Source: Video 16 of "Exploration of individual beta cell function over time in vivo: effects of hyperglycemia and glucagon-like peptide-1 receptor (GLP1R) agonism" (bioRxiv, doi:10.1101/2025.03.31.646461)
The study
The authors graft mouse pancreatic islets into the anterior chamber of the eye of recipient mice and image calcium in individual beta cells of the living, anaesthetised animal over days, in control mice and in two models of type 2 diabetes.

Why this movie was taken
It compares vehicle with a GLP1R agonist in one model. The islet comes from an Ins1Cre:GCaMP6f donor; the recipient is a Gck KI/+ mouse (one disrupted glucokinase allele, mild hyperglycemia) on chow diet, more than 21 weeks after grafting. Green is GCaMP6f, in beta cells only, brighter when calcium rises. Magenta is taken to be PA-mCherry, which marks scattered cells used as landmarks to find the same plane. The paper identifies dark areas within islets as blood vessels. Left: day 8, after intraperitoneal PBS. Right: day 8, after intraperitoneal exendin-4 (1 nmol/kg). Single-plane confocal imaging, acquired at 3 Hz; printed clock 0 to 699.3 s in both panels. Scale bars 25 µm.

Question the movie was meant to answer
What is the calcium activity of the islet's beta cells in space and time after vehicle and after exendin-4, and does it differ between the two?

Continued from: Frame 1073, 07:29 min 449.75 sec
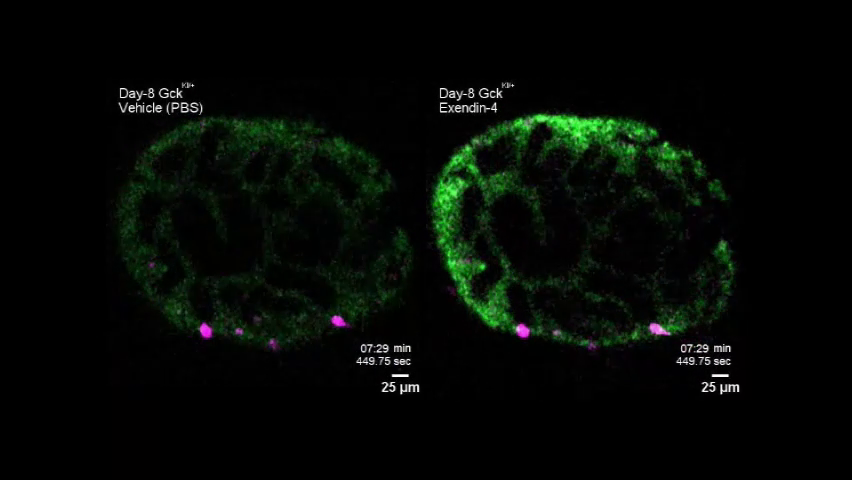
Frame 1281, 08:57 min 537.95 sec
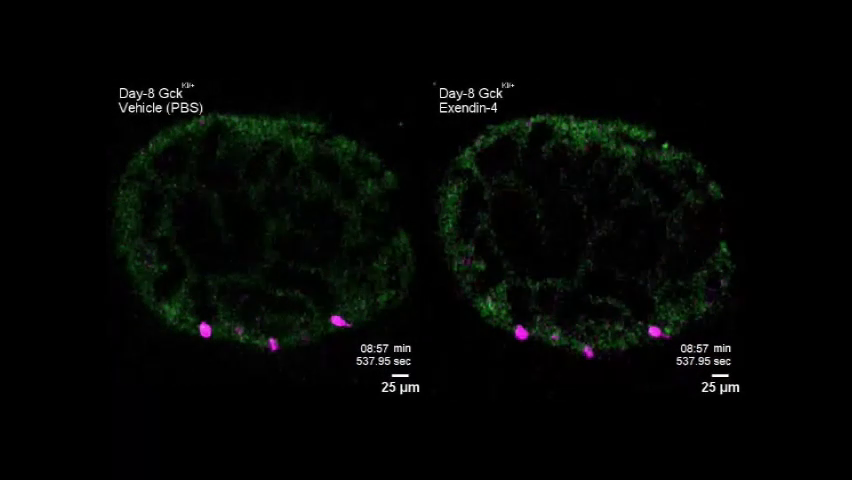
After exendin-4, the beta cells drop out of their broad pulse and enter the longest quiet phase so far. GCaMP6f on the left and upper margins has fallen sharply by about 465 seconds, even allowing for the jolt that pinches the waist then, and it stays low at every point checked from 478 to 538 seconds. By 509 seconds the cords and vessel-like spaces are back near their earlier arrangement but the margin is still dim, so this is mainly a calcium fall.

The left and upper margins, last to stay active, have now quieted too, and no region has visibly restarted, although a very brief pulse could be missed. Probably K-ATP channels have reopened and pumps have cleared calcium. Exendin-4 is unlikely to have been cleared this abruptly, so cAMP appears to strengthen active episodes rather than abolish pauses. Falling blood glucose could contribute, but was not measured here.

After vehicle, calcium stays low. With matching lower landmarks at 538 seconds, the two conditions nearly converge.

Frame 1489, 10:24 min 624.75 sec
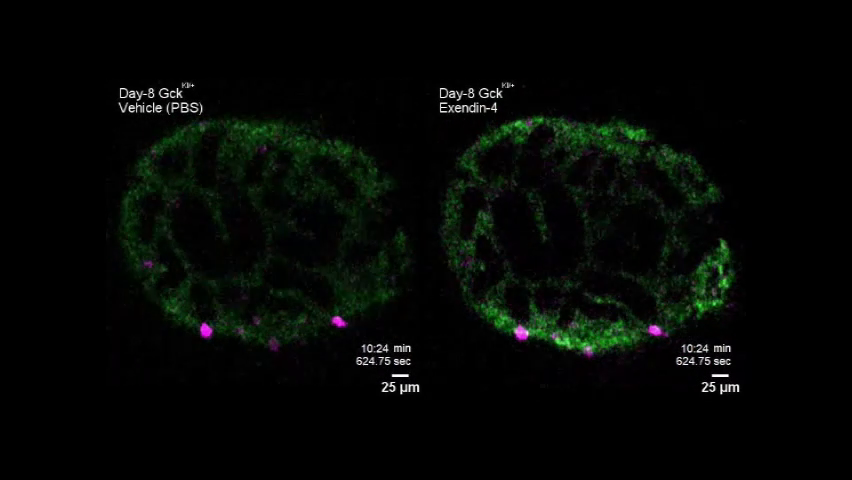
After exendin-4, the beta cells end their long quiet phase and fire again, so the earlier silence was a pause in the oscillation rather than loss of the drug response. GCaMP6f stays low through about 615 seconds, although from 577 to 609 the inner cords are largely lost, so displaced tissue makes that stretch less certain. The restart is regional: the tip of the right margin brightens at about 617 seconds and the lower margin between the landmarks by 621. By 624.75 seconds both are strongly active, the upper margin is slightly raised, and the left margin much less so.

At 552 and 567 seconds the cords and faint middle landmark looked much as they do now, yet the margin was dim, so this is mainly a calcium rise. The lower and right margins quieted before the left in the last pulse and now restart first, perhaps because their K-ATP channels and calcium stores recovered sooner.

After vehicle, the signal stays low: the lower edge thickens at 609 seconds through displacement, and a similar plane now shows no matching pulse.

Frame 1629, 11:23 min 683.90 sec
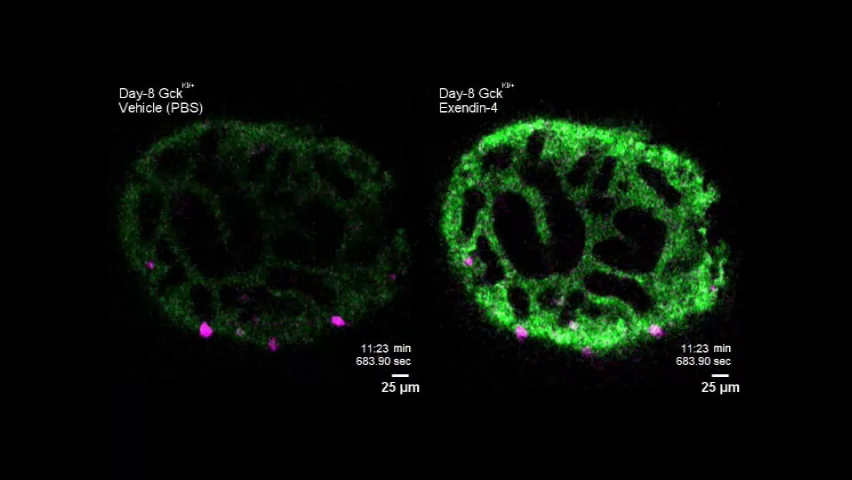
After exendin-4, the beta cells build from a regional restart to the broadest calcium rise so far, with the inner cords brighter than in any earlier pulse. The lower margin eases by 634 seconds and is strong again by 638. The right side follows by about 647, the upper margin by about 651, and by 663 nearly the whole margin is high, including the left. By 684 the cords between the vessel-like spaces shine too.

This recruitment takes about 25 seconds, far slower than the sweep of a few seconds near 330 seconds. It therefore looks less like one gap-junction wave than regions reaching threshold in turn and then staying active, with cAMP probably boosting calcium entry and store release. The long pause may have let more cells recover together.

PA-mCherry cells at the left, right and lower margins are similarly placed at 645 and 684 seconds, yet the cords are about twice as bright at the later time. Inner cells therefore do join, though small focus differences may add to the change.

The swollen outline and lost cords at 674 seconds are a jolt.

After vehicle, the signal stays low, even with closely matching landmarks at 684 seconds, so here the difference spans margin and core.

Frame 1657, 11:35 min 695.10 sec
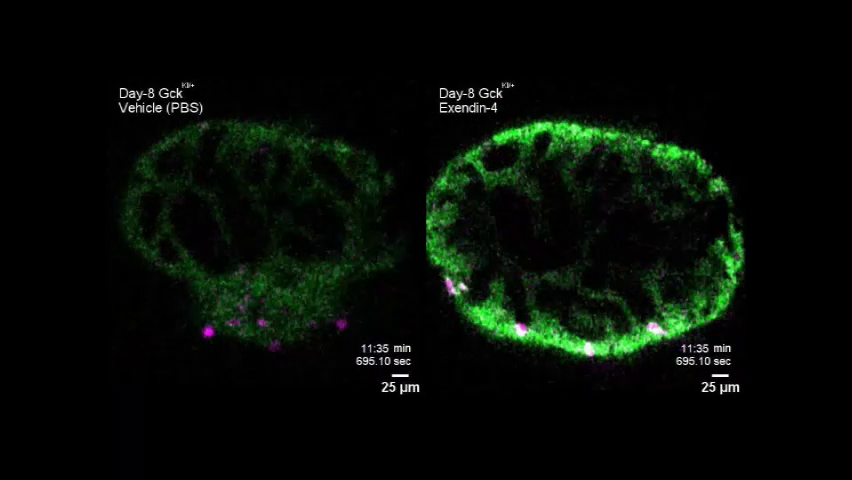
After exendin-4, the beta cells sustain their broadest active phase: GCaMP6f stays high in the margin and inner cords from 684 to 693 seconds, with no visible wave or region dropping out. Nearly the whole margin has now been active for about 30 seconds, so regions that started separately overlap in a long active phase, probably because cAMP sustains calcium entry and store release in each.

The core's sudden darkening by 695 seconds is probably not calcium falling in inner cells. The outline widens, the cords fade and a new pair of PA-mCherry cells appears at the lower-left margin, so another plane, perhaps deeper, has come into view. Its margin is bright too. A small shift can hide active cords this way, so dim cords count as quiet cells only when the landmarks match.

After vehicle, the lower islet also bulges at 695 seconds, but its cells stay dim.

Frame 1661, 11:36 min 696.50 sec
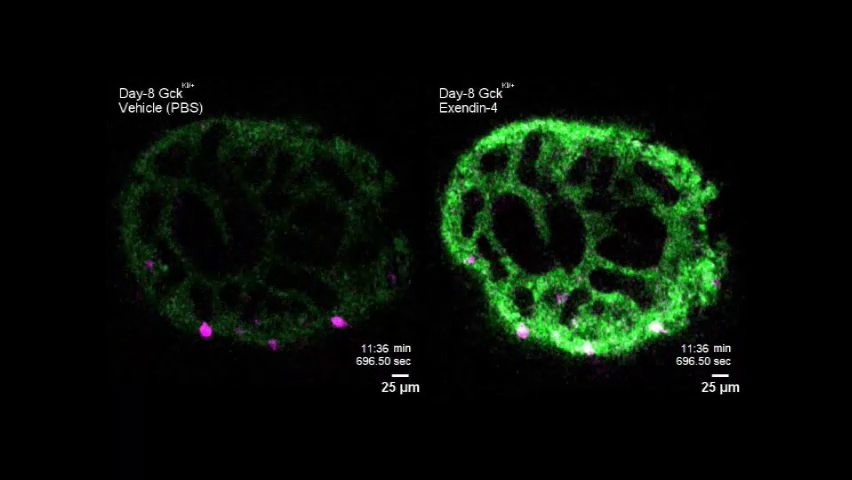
After exendin-4, the inner beta cells are still part of the broad active phase. As the islet settles within 1.4 seconds, the cords return around the vessel-like spaces with clear GCaMP6f signal, while the widened outline and the extra pair of PA-mCherry cells at the lower-left margin disappear. The dark core was therefore displaced tissue. Calcium could rise this fast, but it could not restore anatomy.

Both islets now show a very similar pattern of five PA-mCherry landmarks, one on each side and three below, making this one of the best-matched comparisons. After vehicle, the same cord network is present but barely visible, so the difference spans margin and core and is hard to blame on depth. The signal remains uneven after exendin-4, strong in the lower islet and weaker in several central cords, perhaps through differences in calcium, GCaMP6f expression or light scatter.

After vehicle, the lower bulge retracts without a calcium pulse.

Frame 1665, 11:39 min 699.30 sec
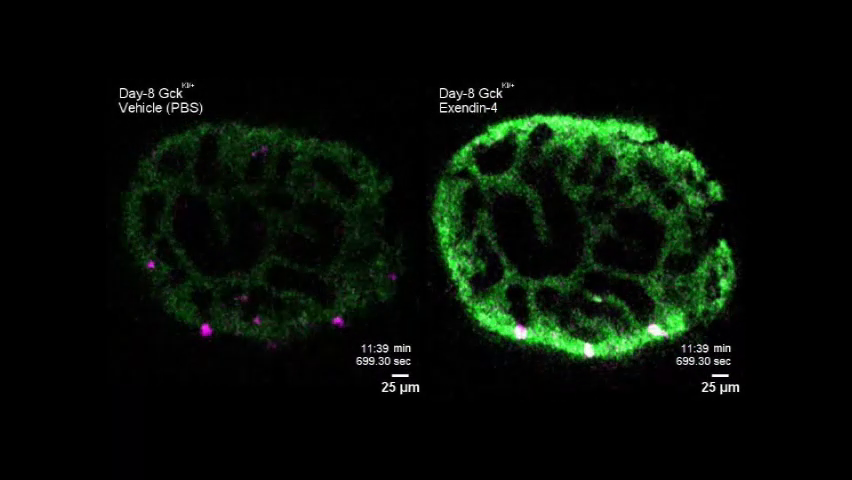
After exendin-4, the beta cells are still in their broad active phase when the recording ends, so its full length, at least 35 seconds in most of the margin, is unknown. GCaMP6f stays strong along the left, upper and lower margins. The inner cords keep clear signal at 697.5 seconds but are thinner and dimmer by 699.3, as the left side bulges, the right margin splits open and the side PA-mCherry landmarks vanish. Displacement probably explains most of that fading, although the lower landmarks remain sharp and some calcium fall in inner cells is possible. One small bright spot in a lower cord could be a single active cell or newly exposed tissue.

After vehicle, a PA-mCherry pair appears in the upper islet, but the signal stays low, as throughout. In this islet, exendin-4 therefore accompanies pulses that are sometimes regional and sometimes sweep nearly the whole margin, a long pause and a broad final rise, probably through cAMP amplifying glucose-dependent activity; blood glucose was not shown.

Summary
The grafted beta cells sense host glucose through blood supply. In beta cells generally, glucose metabolism closes K-ATP channels, calcium enters and insulin is released; GLP1R activation raises cAMP, which amplifies this.

After exendin-4, GCaMP6f starts high around much of the margin (0 s). The left side climbs over the first 100 s and falls last, by about 160 s (162.05 s). Pulses then recur. Some are regional (237–253, 266–280 and 293–308 s). Others sweep nearly the whole margin within about 4–8 s (206–213, 327–331, 350–354 and 419–427 s), the later ones outlasting the first. Calcium falls by about 466 s and stays low to about 615 s, although displaced tissue makes 577–609 s less certain. Activity restarts at the right and lower margins (617–624.75 s), covers nearly the whole margin by 663 s and the inner cords strongly by 684 s. It is still high at 699.3 s.

After vehicle, GCaMP6f stays low and steady apart from motion and a plane shift (about 318–375 s). Landmarks and vessel-like spaces separate jolts from calcium events.

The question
Partly answered. In this islet, the pattern clearly differs: vehicle shows no pulse, whereas exendin-4 accompanies repeated regional and near-complete pulses and, finally, inner-cord activity. Well-matched frames at 383.95, 684 and 696.5 s show this; at 537.95 s, during the pause, the two nearly converge.

The paper's other movies give context. A matching-looking Gck KI/+ islet shows no obvious islet-wide pulse on day 7 without drug (Video 13), like vehicle here. On day 0 it shows occasional bright rises along the margin (Video 9), so some activity occurs without exendin-4. The control-mouse islet pulses about every 30 s after vehicle alone (Video 14), so vehicle silence is not general.

The movie cannot establish that exendin-4 caused the difference: it shows one islet, one recording per treatment, no recording immediately before injection and no blood glucose. Grain is coarser after exendin-4 at equal displayed brightness, suggesting higher gain, so timing is safer evidence than level. Weak single-cell activity after vehicle cannot be excluded.

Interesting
1. Exendin-4 does not prevent a pause of about 150 s (466–615 s). cAMP may strengthen active episodes without removing the slow metabolic or electrical cycle. I am confident of the pause, not its cause. Imaging cAMP and calcium together during a glucose clamp would separate drug signalling from glucose changes.

2. Near-complete pulses start in different places: lower and right (206 s), upper right (322 s), lower left (350 s) and left (419 s). They spread at very roughly 60–100 µm per second, like gap-junction waves in slices (PMC3554663). Leaders in isolated islets are also peripheral and change between waves (PMC11820133). One plane could miss the true origin. Confidence is moderate. Fast volumetric imaging and connexin36 loss or rescue would test it.

3. Some persistent dark spaces exceed 50 µm by the printed scale bar, much wider than typical islet capillaries. They could be dilated vessels, but also GCaMP6f-negative cells or cyst-like cavities after long engraftment. I am confident of their persistence, unsure of their identity. Intravenous dextran, then endothelial, endocrine and stromal staining, would distinguish these.

